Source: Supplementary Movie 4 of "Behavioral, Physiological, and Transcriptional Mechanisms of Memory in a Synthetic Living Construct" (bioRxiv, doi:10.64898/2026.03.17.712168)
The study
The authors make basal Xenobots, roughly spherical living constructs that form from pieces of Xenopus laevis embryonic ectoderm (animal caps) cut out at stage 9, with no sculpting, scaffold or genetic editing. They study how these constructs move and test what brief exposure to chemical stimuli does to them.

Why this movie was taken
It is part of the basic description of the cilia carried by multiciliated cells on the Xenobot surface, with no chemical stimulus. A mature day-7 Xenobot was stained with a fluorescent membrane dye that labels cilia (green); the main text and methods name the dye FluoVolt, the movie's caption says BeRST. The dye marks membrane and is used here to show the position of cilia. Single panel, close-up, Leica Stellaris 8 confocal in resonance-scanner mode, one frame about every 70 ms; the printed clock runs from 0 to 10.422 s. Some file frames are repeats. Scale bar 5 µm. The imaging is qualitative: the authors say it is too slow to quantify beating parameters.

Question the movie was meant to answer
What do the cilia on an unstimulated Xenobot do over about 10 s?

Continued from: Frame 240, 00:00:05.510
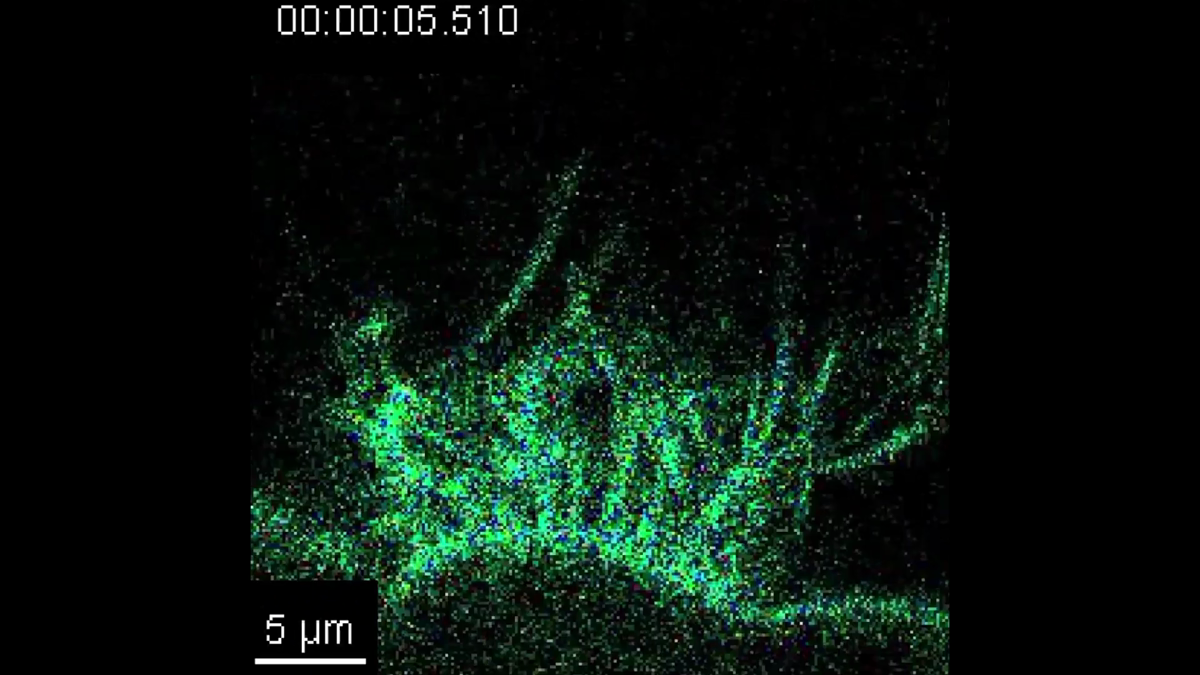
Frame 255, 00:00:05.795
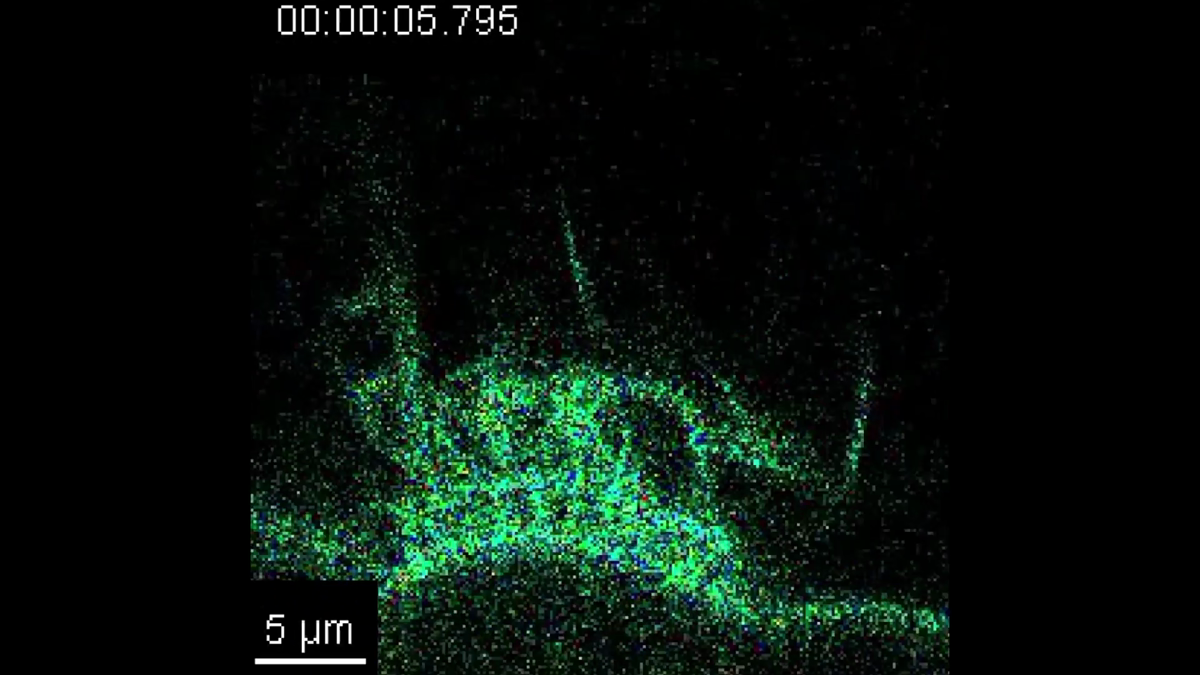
The tuft reaches full extension and then refolds, with bent and straight cilia side by side on the same cell. At 5.580 s at least four nearly straight cilia stand over the bare neighbour, tips about 19 µm above the dome, while a thick central bundle bends into a C about 3 µm in radius, opening toward that neighbour. It resembles the C at 5.225 s, so this is probably a recurring part of the beat. Its thickness suggests several cilia bending together, consistent with local coupling.

The upright row persists at 5.652 s, then a bundle sweeps low and outward over the neighbour by 5.724 s. On the opposite flank a cilium ends in a tight loop, then a hook; active bending, contact with neighbours or scan distortion could cause this. The tuft finally folds into a mat about 7 µm deep, about 0.57 s after the last fold, again fitting the apparent cycle. The last step, from tall flank shafts to the fold, takes a single sample even though both poses carry the 5.795 s reading, because the printed clock slips slightly against the images.

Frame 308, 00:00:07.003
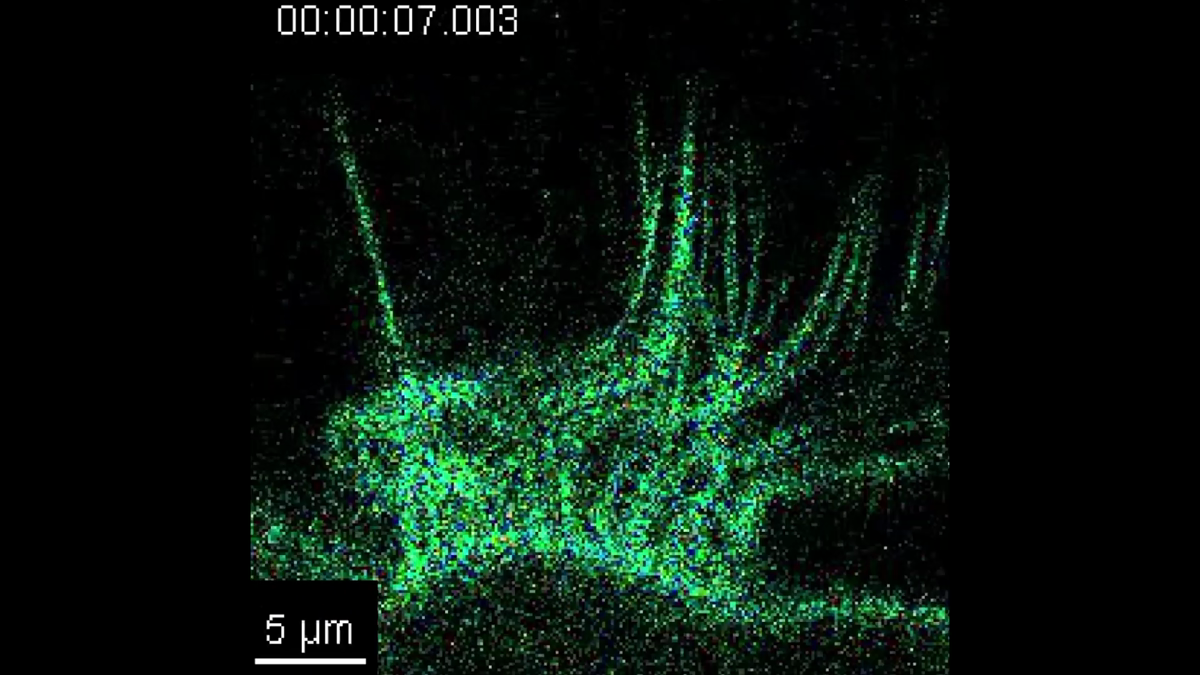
The tuft keeps beating, reaches its fullest extension so far, and returns to some earlier poses. At 6.578 s tall cilia crowd the centre and bare-neighbour side, tips about 21 µm above the dome. At 6.863 s the cilia resemble their pose at 5.795 s: a deep folded mat, shafts arching toward the bare neighbour, and short upright shafts beyond. An outward fan over that neighbour at 6.079 s likewise returns, with more shafts, at 7.003 s. A regular waveform would give such repeats, though among so many samples a few close matches could arise by chance. Folds at 6.292 and near 6.863 s lie about 0.6–0.7 s apart, a loose fit to the half-second apparent cycle, still probably undersampled.

At 6.292 s two C-shaped bundles, about 6 µm apart, bend the same way toward the neighbour. Separate ciliary groups therefore share a bending direction, as expected if their basal bodies are aligned.

By 7.003 s the shafts grade from upright over the centre to strongly tilted over the neighbour, some tips about 21 µm above the membrane. A phase gradient could produce this, but so could cilia splaying from a convex dome; the lone shaft slanting oppositely on the other flank favours some splay.

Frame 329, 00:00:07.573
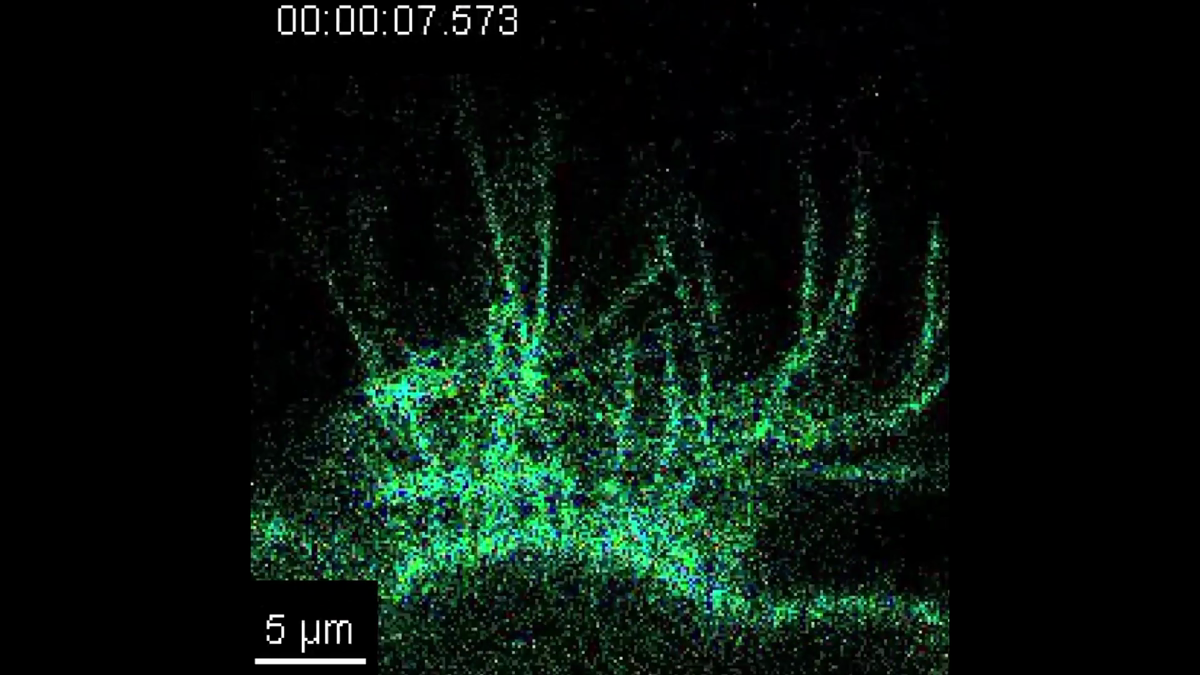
The cilia keep beating, and their recurring hooks now give the best hint of stroke direction. At 7.146 s a thick bundle bends into a C and extends toward the bare neighbour. After the tuft folds at 7.361 s, the next pose shows at least two hooked shafts or bundles about 4 µm apart, also curving toward that neighbour, while others run outward and turn up beyond them. In known recovery strokes, the base swings back first and the tip trails in the direction of the preceding power stroke. If these hooks are recovering cilia, this cell probably drives fluid toward the bare-neighbour side. Their repeated orientation fits aligned basal bodies, but no stroke is followed from start to finish.

By 7.573 s two central cilia again reach about 20 µm, and at least three over the neighbour turn upward. The dome stays put. The folds near 6.863 and 7.361 s lie about 0.4 s apart by sample count, so the apparent cycle is loose and still probably undersampled.

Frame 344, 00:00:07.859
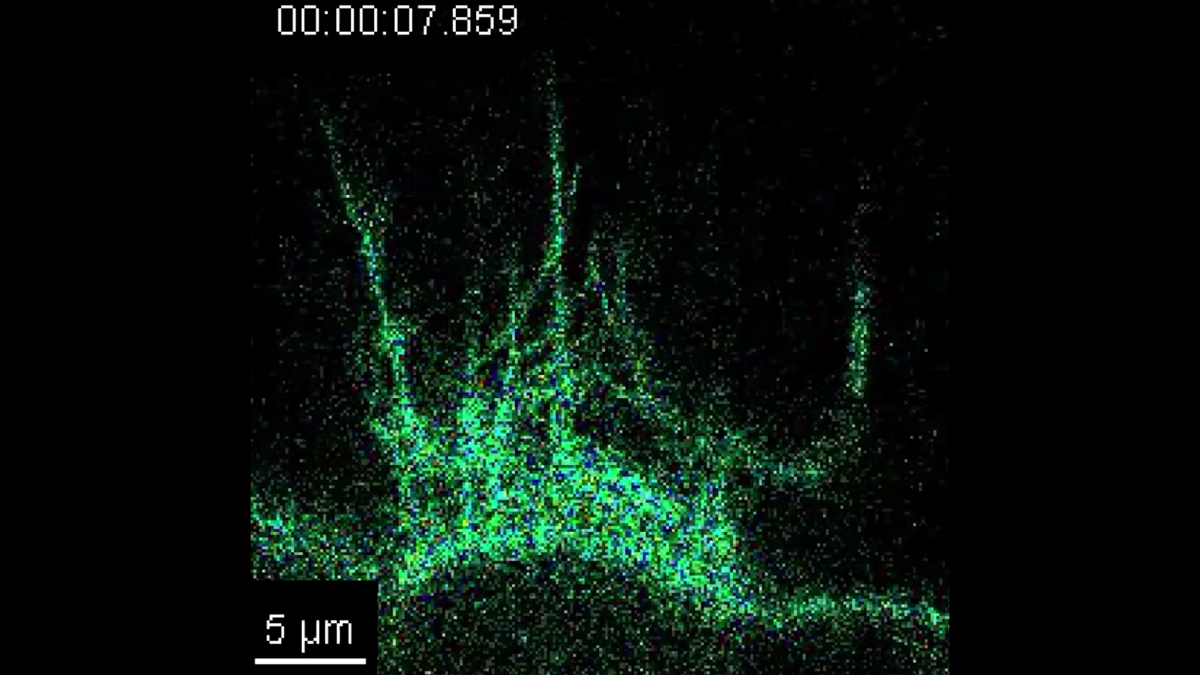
The tuft goes through another extended-to-folded cycle, and this time the extended pose seems to shift across the cell. Tall shafts stand over the centre at 7.573 s, converge in a peak about 6 µm closer to the bare neighbour at 7.645 s, then form an upright bundle over that neighbour at 7.717 s, while the mat thickens behind them. A stroke sweeping toward the neighbour or a phase gradient between ciliary groups could produce this order. It fits the direction suggested by the hooks, but undersampling can still invent or reverse apparent travel.

The opposite flank follows different timing: its cilia stay tall while the centre folds. By the second pose carrying the 7.788 s reading, both are low and shafts arch around an open pocket toward the neighbour, about 0.57 s after the last fold.

By 7.859 s the centre and opposite flank have re-extended, tips about 22 µm above the unmoved dome, close to the tallest seen before. One shaft over the neighbour again appears to run low before turning upward.

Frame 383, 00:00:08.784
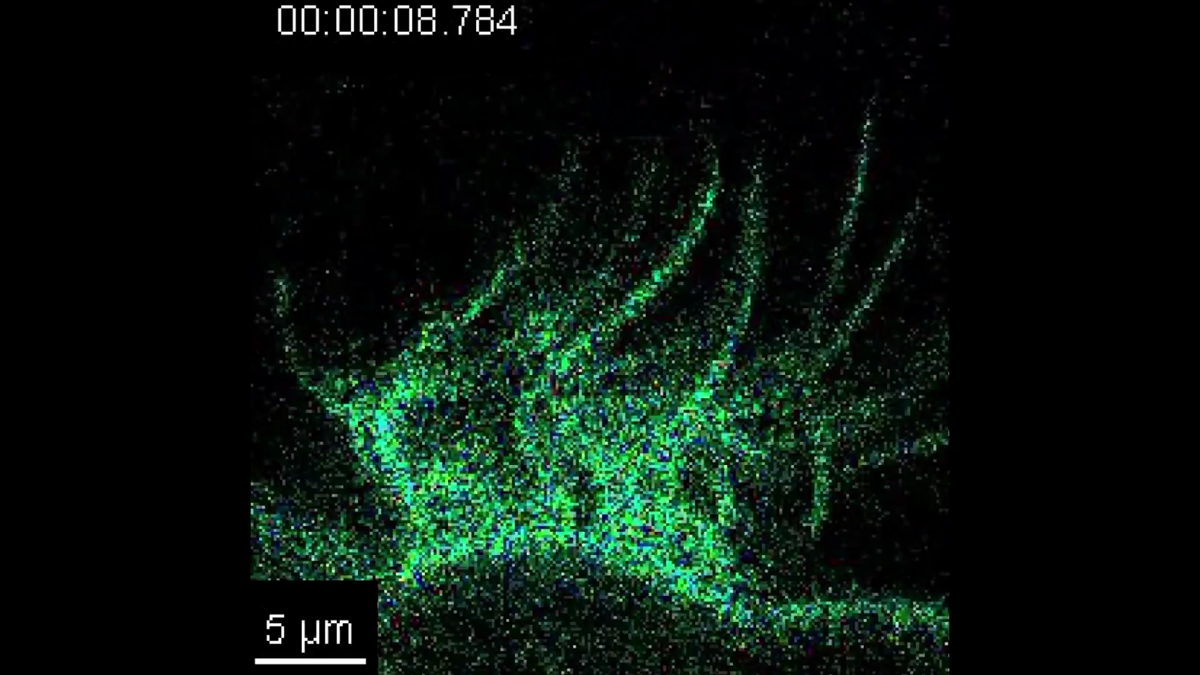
The tuft folds once more, then stays extended for longer than before, ending with its widest shared curvature yet. By 8.357 s most central cilia lie folded, about 0.5 s after the last fold. From 8.429 to 8.784 s tall shafts then stand in seven samples in a row, so the apparent half-second cycle lapses; drifting phase between beat and sampling, or less synchronous cilia, could cause that. The upright group shifts meanwhile: at least five nearly straight shafts stand toward the opposite-flank side of the dome at 8.429 s, span the centre by 8.500 s and lie nearer the bare neighbour by 8.642 s. At 8.784 s at least six shafts, from the centre to beyond the dome's edge, slant toward that neighbour and curve upward distally.

A power stroke toward the neighbour, with viscous drag delaying the tips, would give this shape. At 8.215 s the opposite flank also looks recovery-like: its cilia bulge backward near their bases while a bundle runs low toward the neighbour before rising. Both poses fit the stroke direction suggested earlier, and the shared curvature fits aligned basal bodies. Undersampling can still reverse apparent travel, so the direction remains probable. The opposite flank, bowed outward at 8.784 s, again differs in phase.

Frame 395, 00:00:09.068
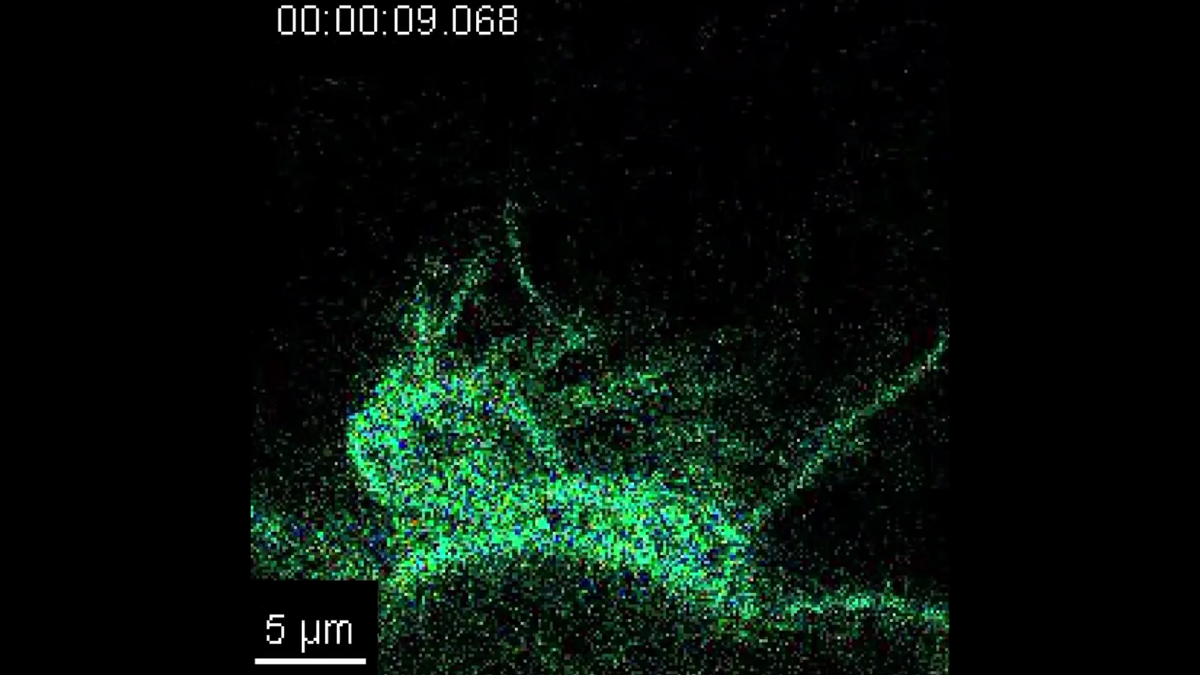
The tuft moves from its shared slant into a fold, in an order that fits power stroke then recovery. At 8.856 s at least six shafts curve together toward the bare neighbour. At 8.927 s a thick bundle on that side bends into a C about 2–3 µm in radius, its distal shafts still trailing toward the neighbour and turning up. By 9.068 s most cilia lie in a dense layer over the dome, with one shaft slanting low over the neighbour. This supports a stroke toward that side, though aliasing could still impose the order.

A central cilium complicates this: it stands about 21 µm tall at 8.927 and 8.996 s, and its tip shifts away from the neighbour by about 4–5 µm. If it is one cilium, it could be nearing the start of a stroke, or showing an aliased reversal.

The fold comes about 0.64–0.71 s after that at 8.357 s, so the apparent half-second cycle is loose and does not measure beat frequency.

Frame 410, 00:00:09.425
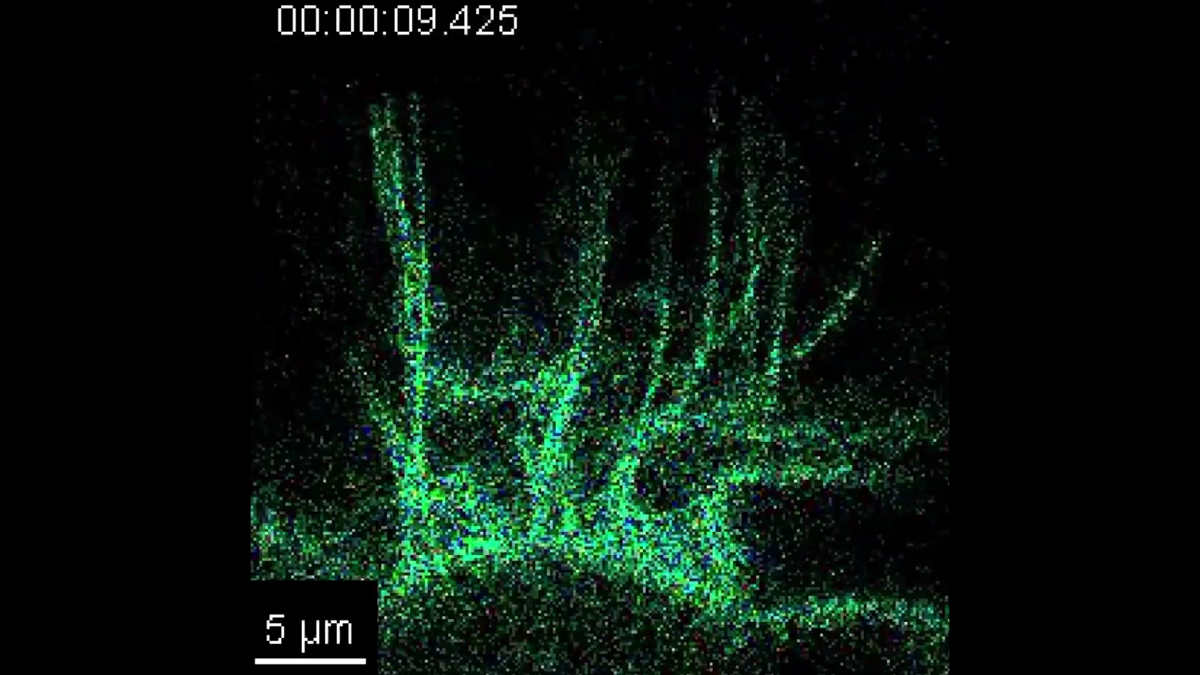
The cilia re-extend from the fold, in an order that again fits a power stroke toward the bare neighbour. At 9.139 s most remain in the mat, with short shafts upright above it. At 9.281 s two emerging shafts tilt away from the neighbour, as expected near the start of such a stroke. Tall shafts follow at 9.354 s. In the second of two poses sharing that reading, a converging peak stands about 5 µm closer to the neighbour, and by 9.425 s central cilia tilt slightly toward it. Cilia may be swinging, or different groups taking turns; at 70 ms sampling, aliasing could still create or reverse this order.

By 9.425 s separate upright bundles span the opposite flank, centre and neighbour side, while others run nearly flat over the neighbour 6–8 µm above its membrane. Such bundles fit locally matched phases within a tuft that is not wholly synchronous. Tips again reach about 20 µm above the unmoved dome.

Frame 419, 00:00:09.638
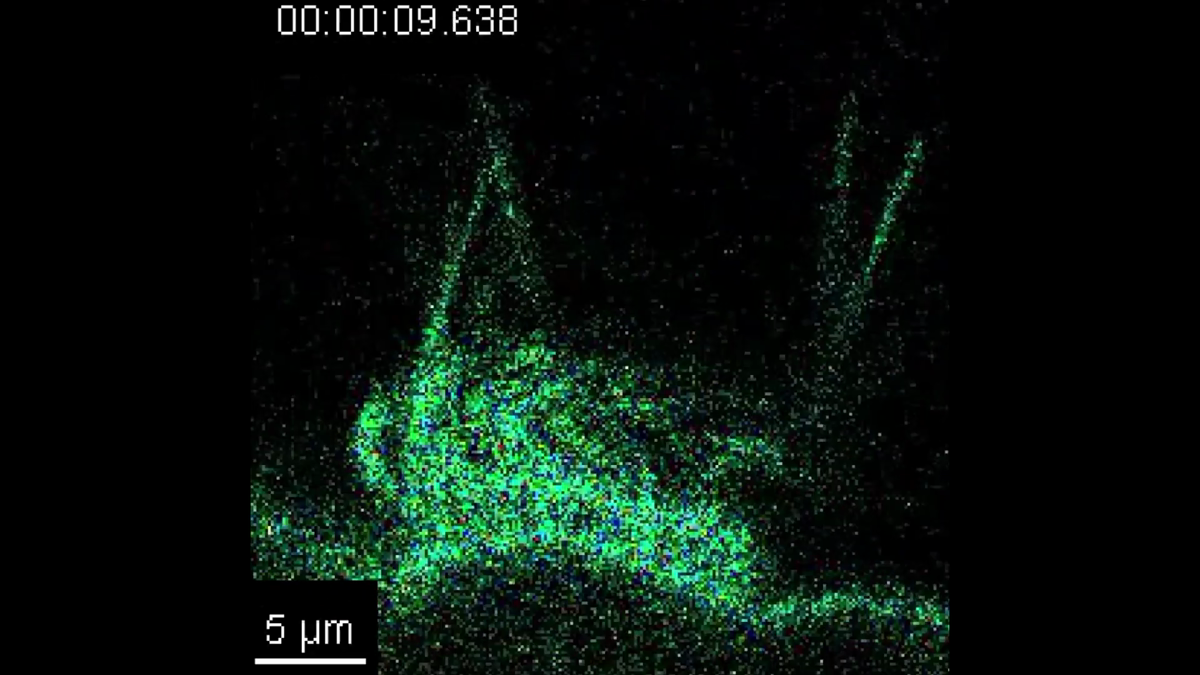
The tuft goes from extended to folded, again in the order expected for a power stroke toward the bare neighbour followed by recovery. The upright bundles of 9.425 s give way at 9.496 s to several shafts that slant toward the neighbour and curve upward distally. In the second of two poses sharing the 9.566 s reading, the centre is folded and a bundle runs nearly flat toward the neighbour. This fold comes about 0.50–0.57 s after the last, so the apparent cycle persists, though aliasing could still impose the order.

The opposite flank keeps its own timing. One cilium there still stands tall as the centre folds, and by 9.638 s a tall shaft leans about 5 µm toward the neighbour at its tip, perhaps beginning its stroke. Below it, a C-shaped bundle bulges outward, as in recovery.

Two straight shafts high over the neighbour fade about 12 µm above its membrane. They may leave the optical section, or belong to another multiciliated cell, so earlier upright rows there may not all come from this cell.

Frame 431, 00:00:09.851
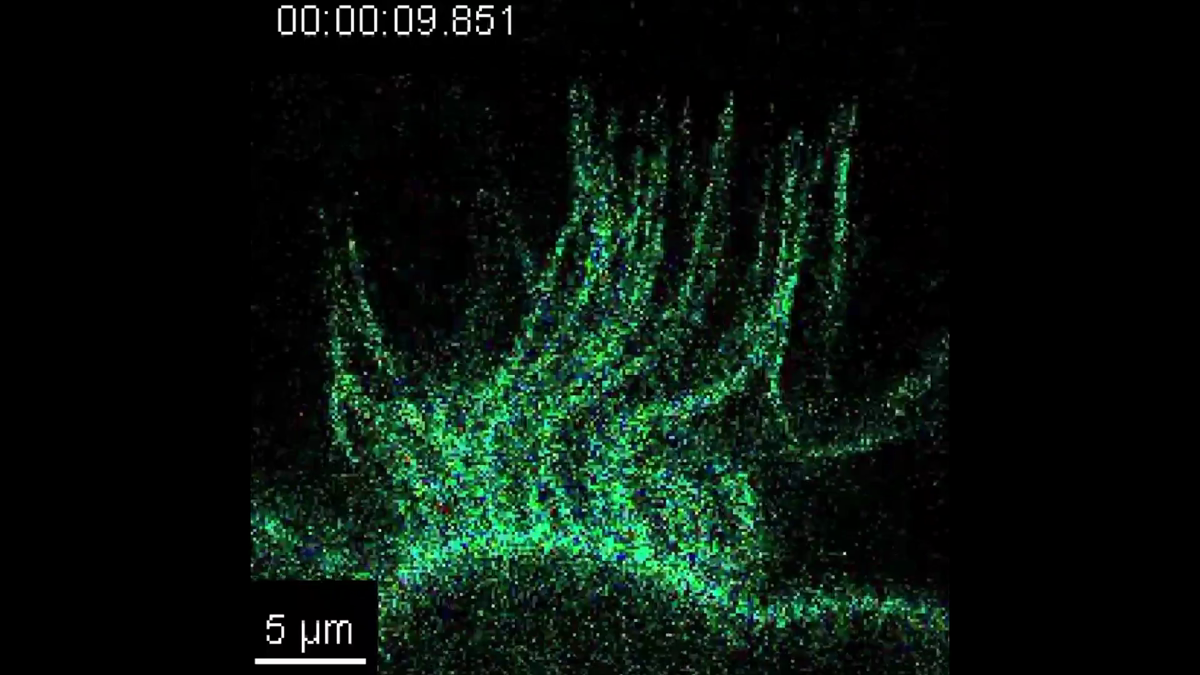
The cilia unfold and sweep across the cell in the clearest order yet for a power stroke toward the bare neighbour. At 9.708 s most are still folded. By 9.781 s several shafts rising from the neighbour-side slope of the dome tilt away from the neighbour. In the first of two poses sharing the 9.851 s reading, tall shafts there and over the centre stand nearly upright. In the second, at least eight slant toward the neighbour and curve upward distally, as if viscous drag delays their tips. Backward tilt, upright, forward slant is the expected sequence, though aliasing could still assemble it from different beats.

The opposite flank again differs: as the rest sweep forward, its cilia splay outward and reach only about 15 µm above the dome. The leaning shaft I suggested was beginning its stroke at 9.638 s is followed by one tilted slightly away, so that reading is weakened.

Elsewhere tips again reach about 20 µm above the unmoved dome.

